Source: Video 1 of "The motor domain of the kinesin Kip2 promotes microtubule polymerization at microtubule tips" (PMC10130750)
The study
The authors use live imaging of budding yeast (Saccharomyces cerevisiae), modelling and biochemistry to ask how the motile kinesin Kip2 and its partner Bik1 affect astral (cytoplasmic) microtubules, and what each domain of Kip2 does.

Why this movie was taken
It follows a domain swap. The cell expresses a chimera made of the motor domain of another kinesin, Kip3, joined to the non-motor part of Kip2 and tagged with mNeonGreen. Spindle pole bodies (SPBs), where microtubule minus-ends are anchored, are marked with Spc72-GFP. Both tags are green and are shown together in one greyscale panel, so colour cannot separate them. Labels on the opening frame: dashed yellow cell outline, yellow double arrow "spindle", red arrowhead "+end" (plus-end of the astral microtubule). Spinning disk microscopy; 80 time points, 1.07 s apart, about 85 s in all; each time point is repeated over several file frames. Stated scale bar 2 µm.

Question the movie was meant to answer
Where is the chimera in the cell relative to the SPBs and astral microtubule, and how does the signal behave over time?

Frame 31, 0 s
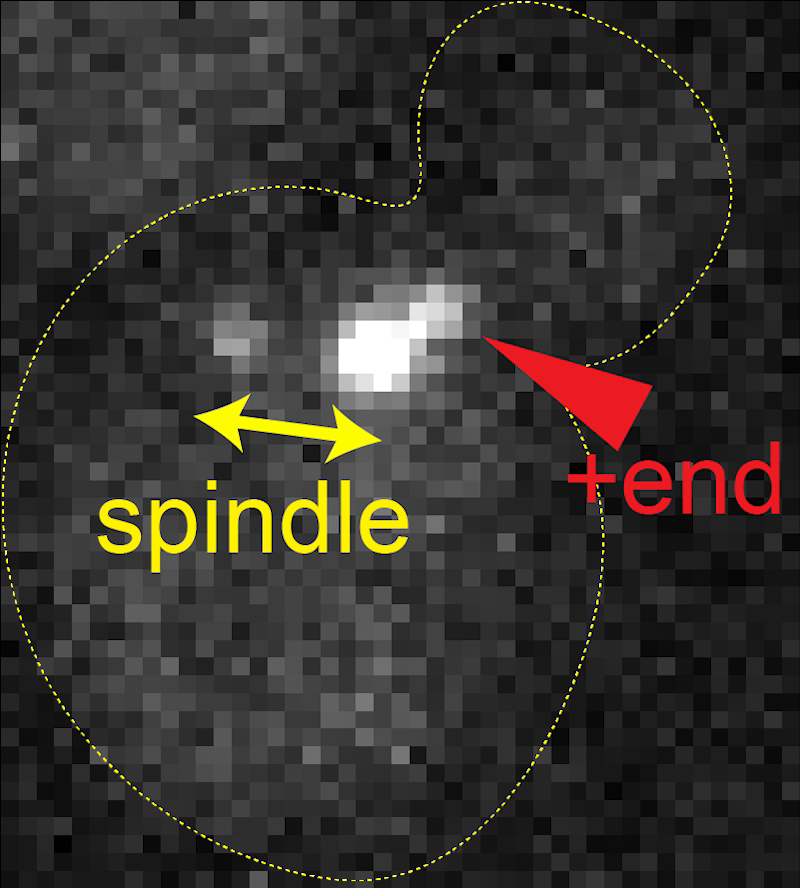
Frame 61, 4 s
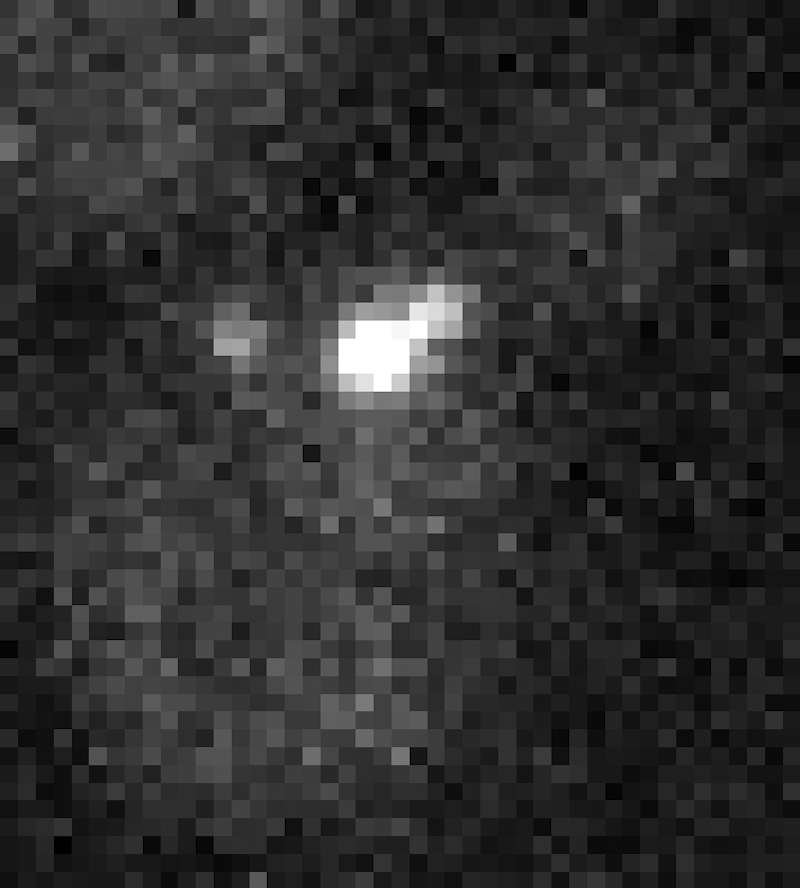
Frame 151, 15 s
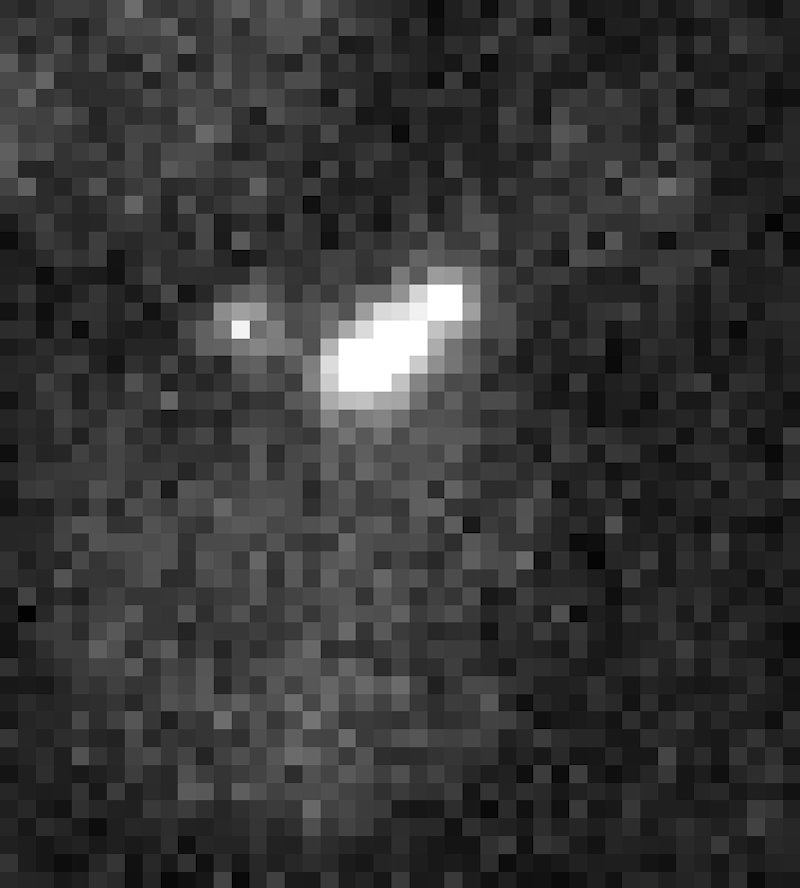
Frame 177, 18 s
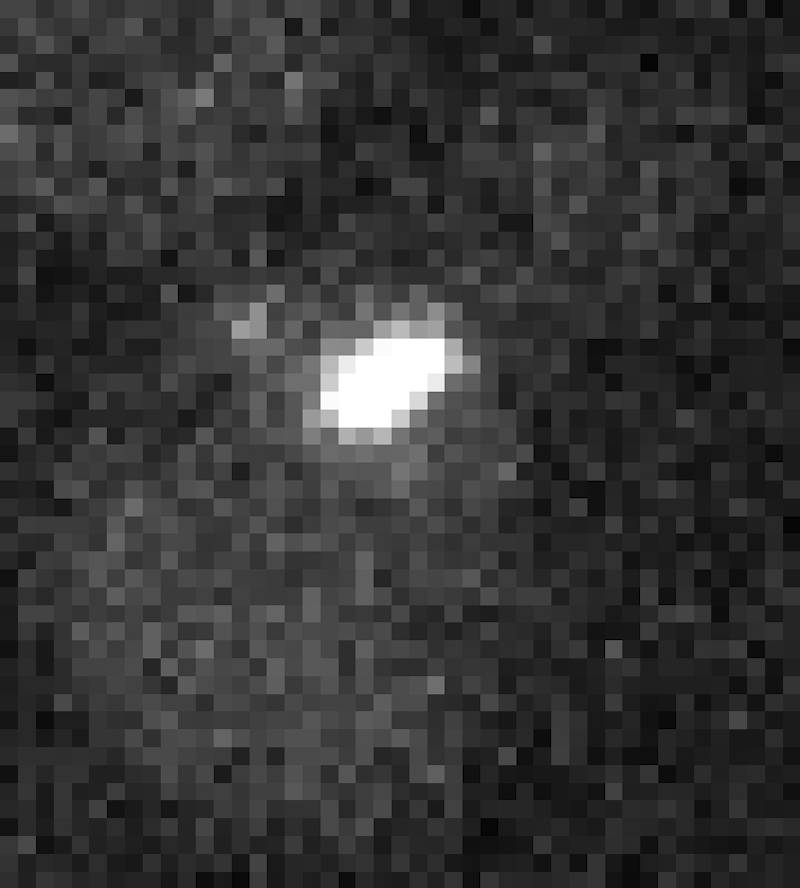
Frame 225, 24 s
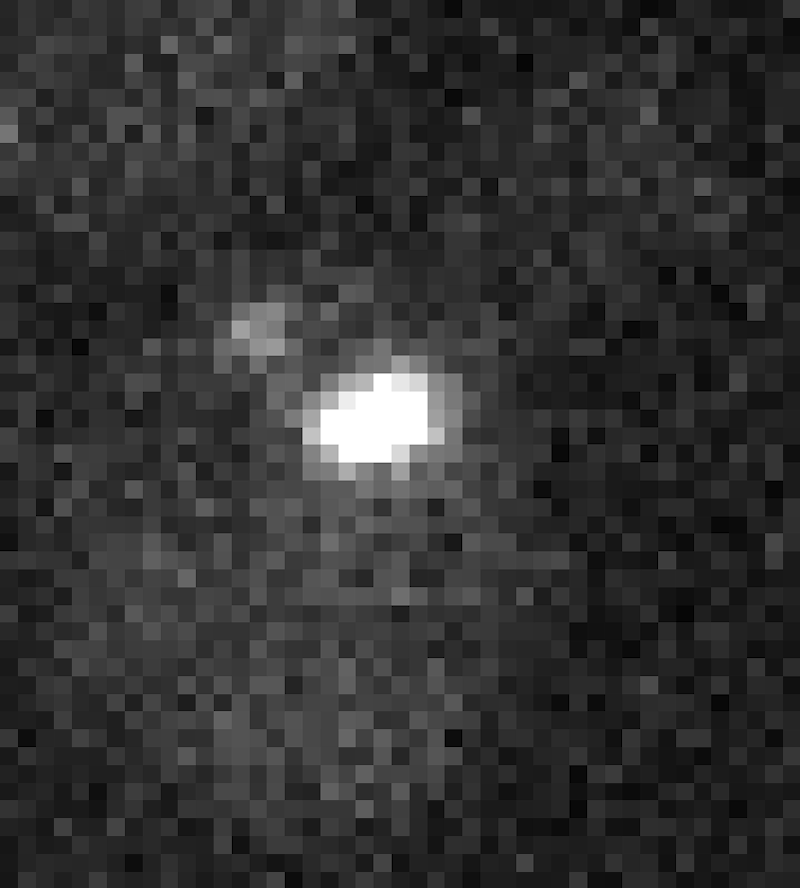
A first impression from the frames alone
Chimera stays on, and at first keeps gaining on, a plus-end that is shortening. The tip focus changes from a dim extension to a saturated spot as the pole-to-tip distance peaks. It then travels back toward the SPB without fading. A kinesin walking to an end that loses tubulin might be expected to drop off, so this suggests tip tracking on a shrinking end, or recapture faster than loss. Inference: the non-motor part of Kip2, perhaps through Bik1, or the Kip3 motor's own affinity for microtubule ends could hold it there. A rotation out of the focal plane could mimic the shortening, and the companion Kip2 construct is described as looking similar, so the retention may be shared rather than special to the chimera.

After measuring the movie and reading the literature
Hybrid kinesin stays on a shrinking microtubule
In the one yeast cell filmed, a hybrid motor protein stays on a microtubule as it shrinks back to the spindle pole, as a motorless Kip2 fragment does in the paper's second movie; whether the tip itself gains protein during the shrinkage cannot be decided from these clipped images.

Three needed tests could not be run: a tubulin label or z-stack to prove shortening, a bik1-deletion or tail-less chimera to prove cause, and a second chimera cell. My robustness and slope script also failed. All that follows rests on one shortening event in one chimera cell and one in a Kip2-NMD cell.

A kinesin walking to a microtubule end might be expected to fall off when that end loses tubulin. I rebuilt the 80 native images and measured the bar between the bright pole and the tip. It lengthens for about 7 s, pauses, and from about 11 s shortens at about 3.2 um/min until tip and pole are one blob. The pole also swings away from the neck, but the separation itself falls. The pooled signal of pole plus microtubule stays at 835-920 units through this, so the chimera does not drain away.

The second half of the claim is weaker. Most of the gain, about 40% in total signal, comes during growth and pause. Tip measures rise somewhat later too, but the tip is clipped and simulations show pole overlap spoils the measure. In most shortening frames, fits with a coated shaft need no separate tip spot. A distinct tip focus is visible only to about 13 s.

It is probably not special to the chimera. In Video 2 the motorless Kip2 part rides a shrinking end at a similar rate, with a mean loss near that of the cytoplasm. The paper reports this, and shows that localisation needs Bik1 and the Kip2 tail but not Kip3. That the same link holds the chimera is my inference. The Kip3 head may help, although intact Kip3 is nearly missing from very short microtubules while Kip2 is not. Tilt remains possible in projected images, but the rate fits the published range and the authors describe this microtubule as shrinking.

The finding is largely in the paper: Fig S1D prints these frames with arrowheads on the retained end, and the review history describes the shrinkage. The nearest outside result is a Bik1-containing Kar9 body that persists, and tends to gain signal, on shrinking yeast ends. Only chimera intensity against length is unreported.

One lead: after collapse the chimera blob dims faster than the Kip2-NMD blob, but both lose about 39% by the end. Unsaturated stacks of many cells, with the missing mutants, would settle it.

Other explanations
(1) Tilt out of plane mimicking shortening: the spindle swings and published images are projections of 17 planes, so tilt would shorten the image without dimming, which also fits the flat flux. Against: typical rate, V2 with a steadier spindle, the authors' description of shrinkage, no clear re-extension for about 55 s. About 15%, not testable here. (2) Kip3 head's own hold on terminal tubulin: not excluded. Against it as main cause: the motorless part suffices in V2 and full-length Kip3 is nearly absent from very short microtubules. About 20%. (3) Recapture of shaft-bound motors by the retreating end: predicts tip brightening at constant total; simulated cap 1733 to 2056 resembles the measured rise, but overlap and clipping do too. About 25% as a contributor. (4) Evenly coated shortening bar without tip enrichment after about 13 s: fits as well as a tip focus; about 40% for those frames. (5) Overlap of tip and pole blur plus clipping: certain contributor below about 0.65 um. (6) The spot is a second pole: raised by a reviewer; the separate dim focus is the other pole and the bar fully collapses. About 5%.

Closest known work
Nearest: PMC10130750 (source, opened): the Kip2 non-motor part tracks growing and shrinking ends and needs Bik1 to localise; it differs only in lacking the Kip3 head. Left as new: only the unquantified chimera intensity during shortening, n = 1. PMC9859758 (opened): a Kar9-Bim1-Bik1 body stays on shrinking yeast microtubule ends, wild-type Kar9 signal 'rather increased' during shrinkage and fell in a double mutant lacking Bik1 and Kar9 contacts; same behaviour and shared partner, different cargo. PMC6754230 (opened): Kip3 at plus-ends scales with length and is nearly absent on very short microtubules, Kip2 is equal at all lengths; static length data, not shrinkage. PMC9259035 (opened): yeast kinetochore proteins track depolymerising ends in lysate; the passages read do not show Kip3 itself doing so. PMC9300613 and PMC6359247: search listing only, not opened.

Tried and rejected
Free-width fits were unstable once spots merged. Two-spot fits without a line give shorter lengths (0.77 um peak vs about 0.9-1.0 um). Cap flux as a test of fading was rejected below about 0.65 um after simulation. Line-model flux for V2 before merging was discarded because the fit ran away (SD up to 553). The width, clip and slope script returned nothing and could not be repeated within the call limit. Frame-wide brightness change rejected: background 26-34 and cytoplasm steady over the first 25 s. 'Keeps gaining while shortening' was not kept.

